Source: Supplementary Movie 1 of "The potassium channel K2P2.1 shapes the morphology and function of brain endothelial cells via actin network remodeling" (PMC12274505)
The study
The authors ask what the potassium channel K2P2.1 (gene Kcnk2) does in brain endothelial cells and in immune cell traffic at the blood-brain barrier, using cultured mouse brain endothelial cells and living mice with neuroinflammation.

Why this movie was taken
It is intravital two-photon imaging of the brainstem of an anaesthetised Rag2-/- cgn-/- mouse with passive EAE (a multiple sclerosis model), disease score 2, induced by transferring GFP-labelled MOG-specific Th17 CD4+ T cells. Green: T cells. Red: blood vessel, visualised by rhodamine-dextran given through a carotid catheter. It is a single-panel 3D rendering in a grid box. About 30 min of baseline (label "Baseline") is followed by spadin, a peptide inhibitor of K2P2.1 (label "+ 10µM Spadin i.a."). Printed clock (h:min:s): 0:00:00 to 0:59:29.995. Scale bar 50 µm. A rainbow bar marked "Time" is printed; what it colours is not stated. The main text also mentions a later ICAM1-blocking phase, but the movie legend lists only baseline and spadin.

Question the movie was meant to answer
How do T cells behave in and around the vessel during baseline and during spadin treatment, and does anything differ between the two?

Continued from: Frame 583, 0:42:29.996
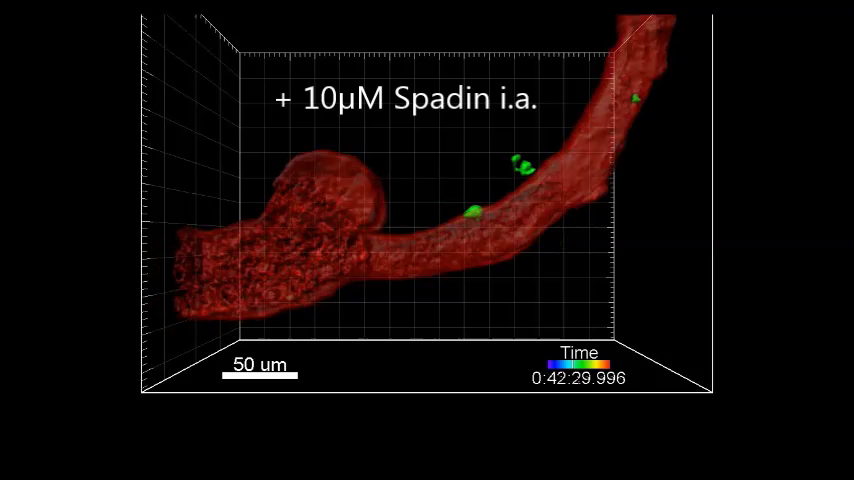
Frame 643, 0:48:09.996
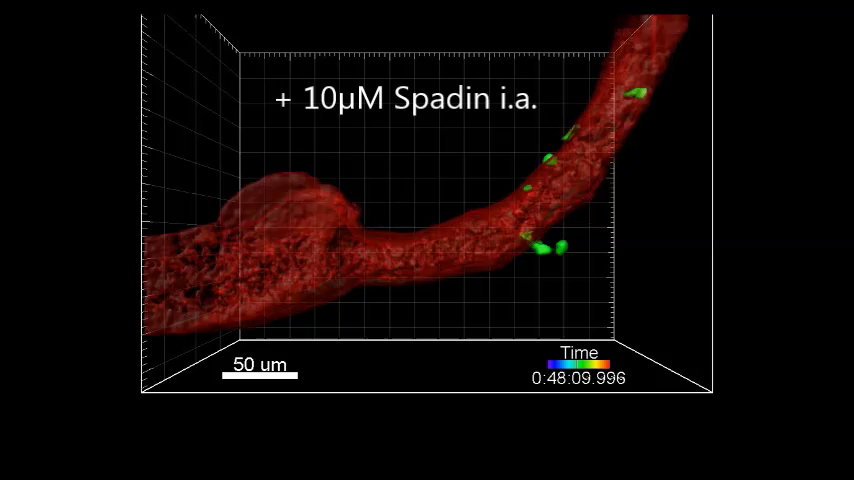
T cells now travel persistently along the vessel, the clearest crawling so far. From 42:29 to 47:13 the inner-margin T cell crosses the vessel's projection toward the outer side of the curve, while a second T cell moves along the inner margin toward the upper branch. Each covers about 33 µm in similar steps, roughly 7 µm/min, while the vessel shifts far less. Polarised actin flow with rapid integrin turnover is probable. The earlier reading of the inner-margin cell as held no longer fits. The second traveller keeps a gap of about 5 µm from the dextran outline from 43:26 to 46:16, so it is probably crawling outside the lumen, in the perivascular space.

A third signal reappears over the lumen and separates into two bodies, either neighbouring cells parting or one stretched cell detected in pieces. By 48:09 the upper of these lies at the inner edge, bright outside the outline and dim over the lumen. The margin itself shifts by about 5 µm in that minute, so only part of this is cell movement. The upper T cell remains anchored.

Two bright bodies also lie beyond the outer margin at 48:09, with a dim piece over its edge. The first traveller may be among them, but this is probably at least one more cell than was seen there before. Such directed movement was absent at baseline, but spadin's role remains unproven.

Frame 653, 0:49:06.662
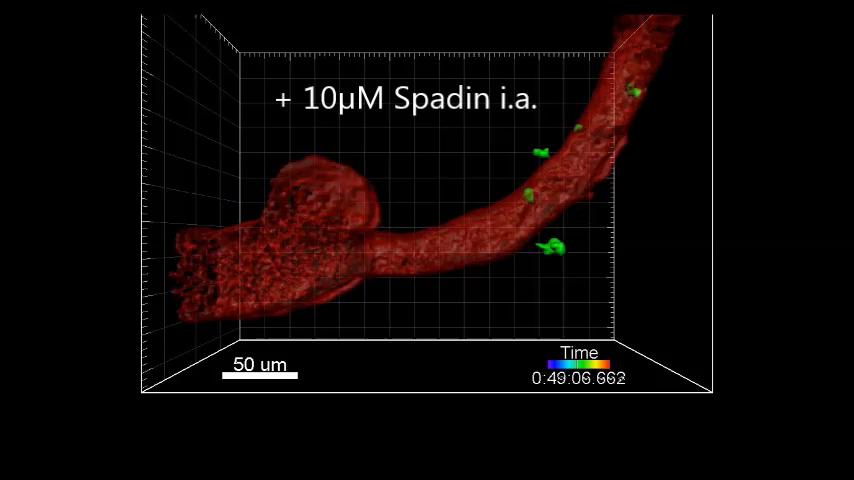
One T cell now appears to leave the vessel on the inner side of the curve, the best candidate for an exit so far. It lay over the lumen at 47:13, straddled the inner edge at 48:09, and now sits just beyond it, within a few micrometres, after moving a further 7 µm. The vessel margin is back where it was at 47:13, so the net shift of about 16 µm belongs to the cell. Diapedesis followed by actin-driven migration into the perivascular space would fit. The cell could instead have been on the vessel's outer face all along, above or below the lumen, and the unlabelled endothelium cannot settle this.

Beyond the outer margin, the pair becomes one irregular body about 19 µm long, with a process pointing back toward the vessel, and the dim piece over the edge is gone. Two touching cells or one reconnected, stretched cell would fit. The body barely moves while the vessel margin recedes, so part of its gap of about 6 µm is vessel shift, and its extraluminal position is likely but not secure.

The T cell that was travelling along the inner margin advances about 8 µm and shrinks to a speck at the edge. The lumen-overlying cell recovers to about 9 µm, probably renewed detection, and the upper cell remains anchored but fragmented. Migration outside the vessel does not itself show that spadin increased crossing.

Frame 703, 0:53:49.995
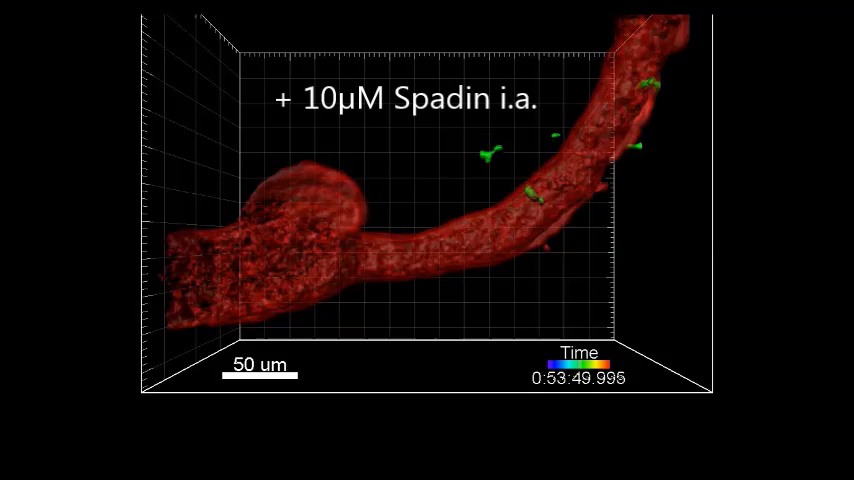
T cells now migrate in two directions, and one clearly leaves the vessel. The T cell that lay over the lumen at 47:13 continues outward from the inner margin, covering about 34 µm in just under 5 minutes (about 7 µm/min) and reshaping from compact to two-lobed. It ends about 30 µm from the lumen, so it is extraluminal, probably migrating by actin flow through perivascular space or parenchyma. Its path from over the lumen makes this the movie's strongest candidate for an exit so far, although passage through the endothelium is not resolved.

The T cell that had followed the inner margin since 42:29 appears to cross the vessel's projection. From a speck at the inner edge it is a bright body over the lumen at 50:03, dims, straddles the outer edge at 51:56 and lies just beyond it from 52:53. Because a gap separated it from the lumen earlier, crawling around the outer face fits better than transmigration. Its sudden gain in size at 50:03 leaves some doubt that it is the same cell.

The outer-margin T cell touches the dextran outline again at 50:03, shrinks, and is undetected by 51:56, possibly through depth. A small GFP body at the inner edge at 51:56 lies about 7 µm outside it by 53:49. The lumen-overlying cell fades and returns near its site, and the upper cell remains anchored. Migration exceeds baseline, but attribution to spadin remains unproven.

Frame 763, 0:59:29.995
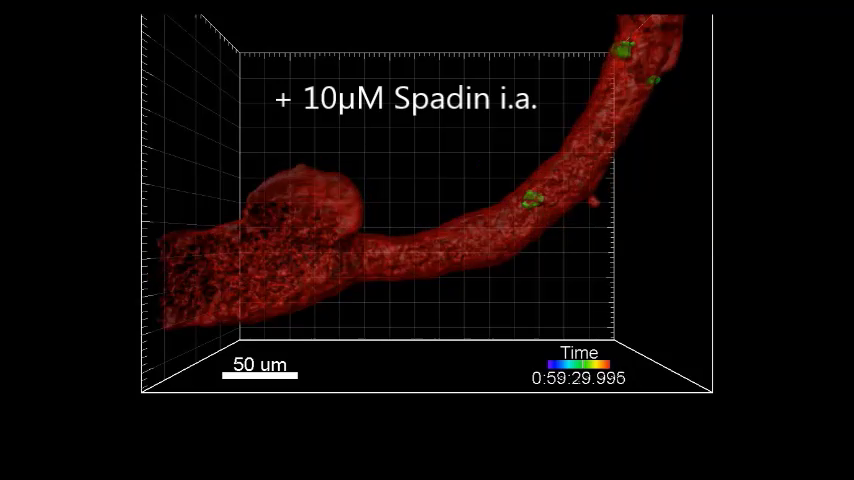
The vessel ends the spadin phase with three detected T cells, all overlapping the dextran outline, so the earlier spread beyond the vessel is not sustained in view. The departing T cell is lost at 54:46, reappears as a speck about 9 µm on at 55:43, still nearly 30 µm from the lumen, then disappears, probably by moving out of the imaged depth. The smaller extraluminal body lasts until 54:46. The outer-edge cell is undetected within a minute; having probably been outside the lumen, it is more likely lost to depth than to flow.

A newcomer enters along the upper branch at 56:39 and advances toward the curve, moving about 17 µm relative to the anchored upper T cell in two minutes. That slow pace fits crawling, inside or outside the lumen, rather than free flow. The upper cell probes across the outer margin but stays, and the lumen-overlying cell fades and recovers at its site.

Overall, baseline showed mostly two held cells. Spadin coincided with more occupied sites, longer travel and clear extraluminal migration, with detected GFP area rising about 2.6-fold between early baseline and 42 to 54 min before falling back. The upper cell's own area stayed similar, so general brightening does not explain the rise. Because gathering preceded treatment, detection is intermittent, and no untreated continuation is shown, this vessel alone cannot establish that K2P2.1 block caused the difference.

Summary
The inflamed endothelium of this brainstem vessel holds Th17 cells at its wall. Such arrest is known to depend on integrins binding ICAM1 and VCAM1, which this movie does not label. From 0:00 to about 24 min, two T cells stay near their sites and repeatedly extend and retract, probably by actin-driven probing. The lower cell's signal drops out and returns at one place (16:03, 20:46), so detection is intermittent. From about 25 min, before spadin, more T cell signal gathers along the curve, forming a cluster that is already present at 30:13 under the baseline label.

Under spadin, T cells occupy more sites, four at 41:33, and some become motile. From 42:29 to 47:13 two travel about 33 µm each, one of them probably along the outside of the vessel. Another lies over the lumen at 47:13, is at the inner edge by 48:09 and moves about 30 µm clear of the lumen by 53:49, so it ends extraluminal. By 59:29 three T cells are detected, all overlapping the vessel. The upper site stays occupied almost throughout, probably by one cell. No passage through the endothelium itself is resolved.

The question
The movie answers partly. At baseline, T cells are few and mostly held, changing shape in place (0:00 to 24 min). During spadin, more sites are occupied (34:56 to 41:33), some cells travel at about 7 µm/min (42:29 to 53:49), and one clearly migrates outside the vessel (53:49). Detected GFP area averages about 110 µm² before 25 min, 150 µm² from 25 to 30 min, 290 µm² from 42 to 54 min and 170 µm² at the end. The anchored upper cell stays near 50 to 60 µm² except for a dip at 25 to 30 min, so the rise is not general brightening. This difference fits greater adhesion and recruitment after K2P2.1 block.

Several things limit that reading. Gathering began at 25:30 to 30:13, before treatment; cells fade and reappear; and only three remain detected at 59:29. The best exit candidate (47:13 to 49:06) could have started on the vessel's outer face, and the cell that reaches the outer edge at 51:56 was probably outside the lumen beforehand. Spadin's action may also depend on channel state: in oocytes 1 µM spadin left basal K2P2.1 current unchanged but blocked later activation by arachidonic acid (PMC7154116). One vessel without a vehicle control cannot establish cause.

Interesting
First, T cell signal repeatedly collects along the inner side of the curve, before and during spadin. Low shear or locally high ICAM1 could make this a capture site. My confidence is low to moderate. Mapping flow and staining ICAM1 in many curved vessels, with adhesion blockade, would test it.

Second, one site on the upper branch holds a T cell for nearly an hour while others move. It could be a firmly arrested cell, or one engaging a perivascular antigen-presenting cell. I am moderately sure of the persistence, but unsure of the cause or whether it is always the same cell. Labelling those cells and imaging T cell calcium would help.

Third, the lumen keeps its calibre along the curve, with no obvious dextran spread, and the small outer spur is already visible at 0:00, so spadin did not create it. T cell gathering may therefore occur without gross leakage. Confidence is moderate, since surface rendering can hide faint leak. Raw extravascular intensity with several tracer sizes would test this.

